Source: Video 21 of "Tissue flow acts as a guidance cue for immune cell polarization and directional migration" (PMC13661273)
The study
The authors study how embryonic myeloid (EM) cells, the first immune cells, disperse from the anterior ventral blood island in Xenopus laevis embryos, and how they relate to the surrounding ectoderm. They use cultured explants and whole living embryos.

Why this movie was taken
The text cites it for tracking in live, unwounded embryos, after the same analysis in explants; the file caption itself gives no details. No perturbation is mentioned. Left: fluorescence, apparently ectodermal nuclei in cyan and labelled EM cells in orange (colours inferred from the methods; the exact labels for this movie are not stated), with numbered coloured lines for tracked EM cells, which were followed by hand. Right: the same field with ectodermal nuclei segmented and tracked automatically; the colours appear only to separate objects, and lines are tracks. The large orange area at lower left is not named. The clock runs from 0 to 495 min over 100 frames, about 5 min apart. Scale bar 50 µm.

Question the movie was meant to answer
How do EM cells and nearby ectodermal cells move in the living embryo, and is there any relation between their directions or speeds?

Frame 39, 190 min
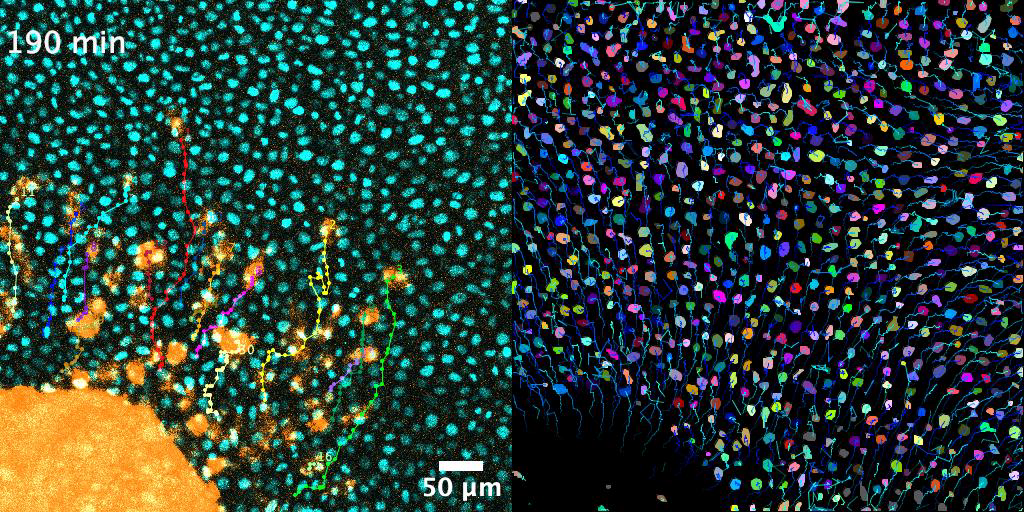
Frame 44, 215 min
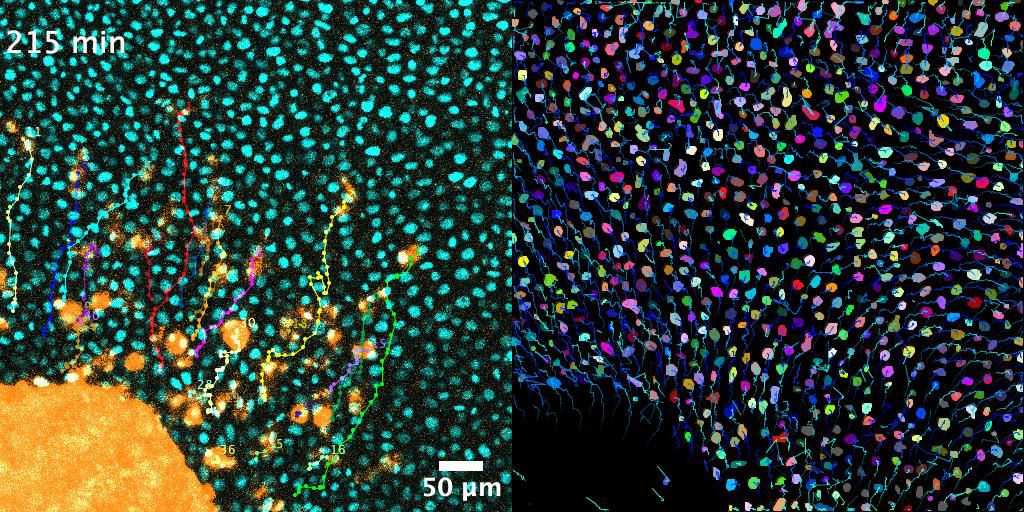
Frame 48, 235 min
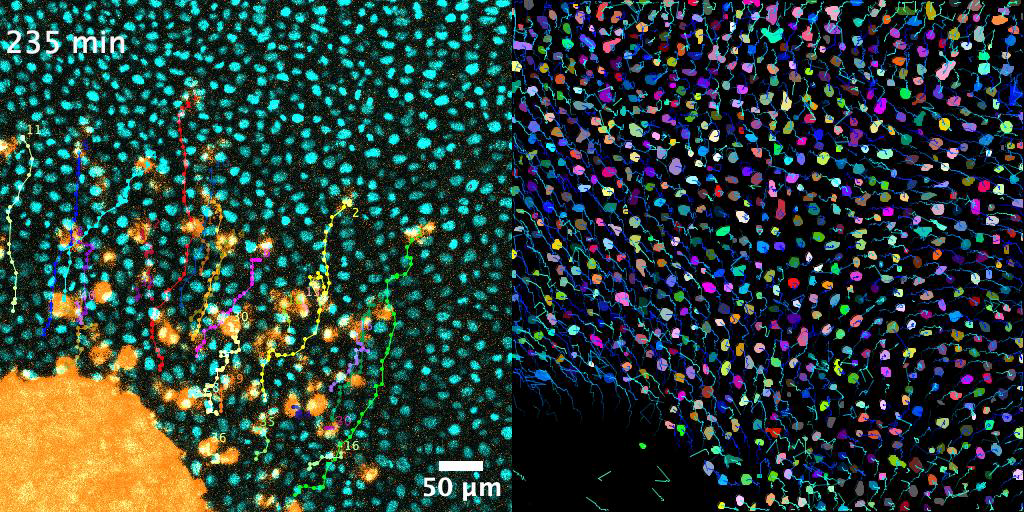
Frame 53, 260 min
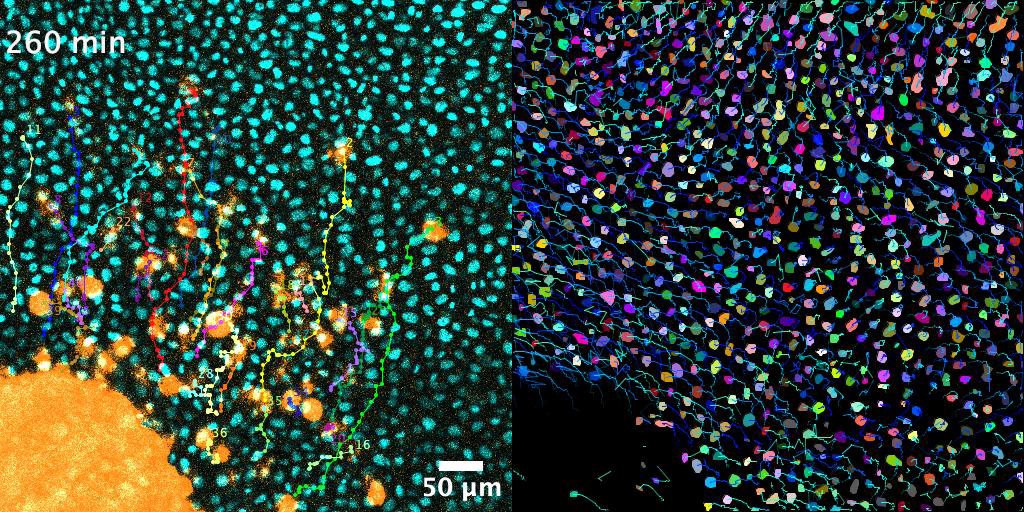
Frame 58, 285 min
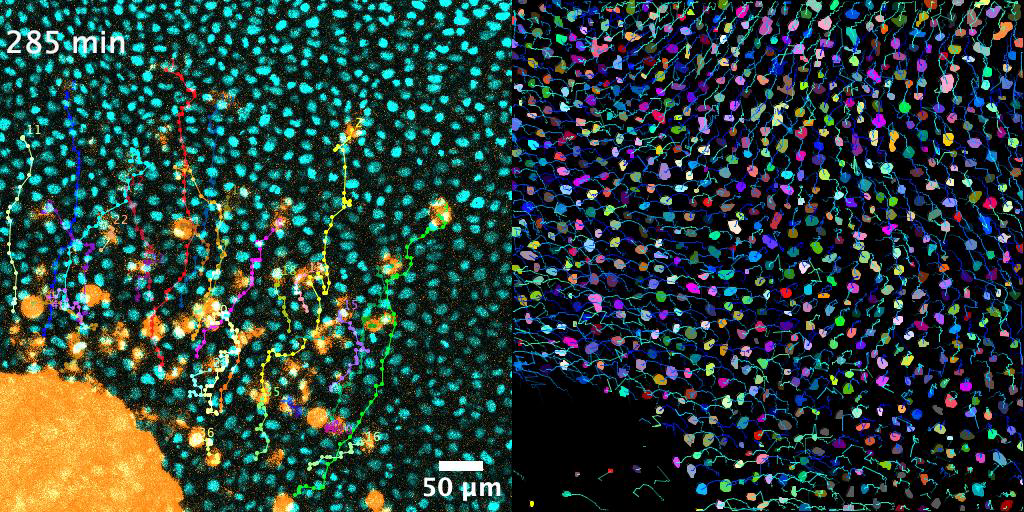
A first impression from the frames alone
Leaders keep crawling outward after the ectoderm reverses, so the shared heading of the first hours is separable from sheet flow. Seen: until about 140 min leaders and nearby nuclei both move outward. The sheet then stalls, and distally it creeps back toward the source while leaders continue outward, e.g. cell 2 advances about 55-60 µm at 235-260 min over nuclei slipping about 8 µm rearward. The turn acts as a natural experiment: carriage and strict alignment fail, and any early directional correlation may have been coincidental. Inference: the outward bias comes from something that does not turn with the sheet, such as crowding, contact repulsion, or a cue or matrix fixed in deeper tissue. EM cells moving against the ectoderm is also possible late, but not early.

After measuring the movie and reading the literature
Lead immune cells keep going as skin reverses
In one living frog embryo, four leading immune cells kept crawling outward for hours after the skin around them began sliding the other way in the image, but the tissue they came from also changed its motion, so much of that reversal is the whole region shifting.

The observation is real, for leaders, in one embryo. Ectodermal nuclei move away from the labelled source for about 150 minutes, stall, then move back. Of seven drawn leader tracks, four last past frame 60, and all four change from moving with local nuclei to moving against them; 17 of their 18 later windows have negative cosine. The other three end earlier and never clearly oppose the sheet. Pooled cosine goes from +0.81 to -0.32 and -0.48 while leaders keep 5-6 um per 5 minutes outward. Cell 2 passes over nuclei, advancing about 57 um as they slip back 6-8 um. The wider crowd differs: late, only about half of automatic tracks go outward, and their cosine with the sheet stays positive.

The interpretation holds only in part. Two needed tests cannot be run here: other embryos and a deep landmark. What can be tested says the reversal is not simply the sheet turning back over a still embryo. The orange mass, probably the grafted blood island, changes motion together with nuclei beside it. The sheet's stretch axis is the same in ten of ten windows, and distal nuclei approach proximal ones in all ten, including the early co-flow. In the graft-edge frame leader-sheet cosine is near zero early and late. Sheet motion from random places at the same time gives +0.66 early and -0.30 late, most of the local value.

Some measurements go against this. Late, the graft moves sideways and stops advancing, but does not move back along the leaders' main axis, while nuclei near them do. Distal sheet retreats first. With global mean removed, cosine still falls from +0.52 to -0.18. Early local alignment exceeds the shuffle, as the paper's guidance idea predicts. So part of the change is local, and I put shared motion as the main cause at about 65%.

EM minus local sheet motion points outward throughout, for leaders (cosine to radial 0.70-0.85) and automatic tracks (0.65-0.84 um per 5 minutes). Carriage plus an outward crawl fits both; 'carriage fails' is too strong. What sets the crawl is untested.

The paper reports a directional correlation from this experiment; passages read mention neither reversal nor frame, and authors call flow one cue among several. Extended Data Fig. 3m,n could not be viewed. Video 31 is only a loose parallel. The decisive test is the authors' seven embryos in a tissue-fixed frame with spatial shuffles.

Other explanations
(a) Leaders follow a cue fixed outside the ectoderm while the ectoderm truly reverses. For: 4 of 4 long tracks flip; near leaders nuclei move down while the graft edge is still in y. Against: constant stretch axis and no flip in the graft-edge frame. About 20%.
(b) EM headings turn with the sheet after a lag. Against for leaders: opposed for about 4 h or more in 3 long tracks, far beyond the paper's 5-min lag. For, in the crowd: positive late cosine and lost outward drift; but subtracting sheet motion leaves a constant bias, so carriage is enough. About 8% for leaders.
(c) Stage drift or registration residue alone. Methods say drift-corrected, yet 1-2 um/5 min translation remains early. Rigid fit R2 0.13-0.66, affine 0.76-0.92, so real deformation is present. I cannot separate growth, repositioning and residue.
(d) Tracking error. EM tip times are rough, but a check shows cell 2 passing nuclei. Below 3%.
(e) Deep tissue carries leaders outward. Not imaged; overlaps with (a), about 10%.

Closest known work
PMC13661273 (opened; the only paper opened): same movie, reports EM-ectoderm directional correlation, EM cells stopping after ectoderm stops in constrained embryos (Fig. 7f, text), and protrusion collapse on ectoderm retraction in explants (Fig. 5a, text). What is left as new: 4 leaders continuing for hours against an image-frame reversal, and the frame dependence of the alignment.
Abstract only, not opened: PMC4398973 (contact inhibition drives Drosophila hemocyte dispersal; possible source of outward bias), PMC9473572 (self-generated gradient guides zebrafish mesoderm), PMC13607135 (Xenopus primitive myeloid metabolism).
Separating active migration from tissue displacement is established (my knowledge). Six searches of titles and abstracts found no EM-cell example; that is weak evidence of absence.

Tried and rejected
Overlay colours from the last frame failed; temporal medians worked. Global-mean subtraction is an incomplete frame correction, and its result goes partly against me. The graft shift is a whole-pixel mask match on a mask cut by the image border, so it is crude. Automatic blobs with an 11-px limit miss fast leaders and favour carried cells. Cell 2 tip distance of 98 um was rejected for the visible blob. Video 31 sheet values were quantised and redone sub-pixel. Video 22 was too small for the test.

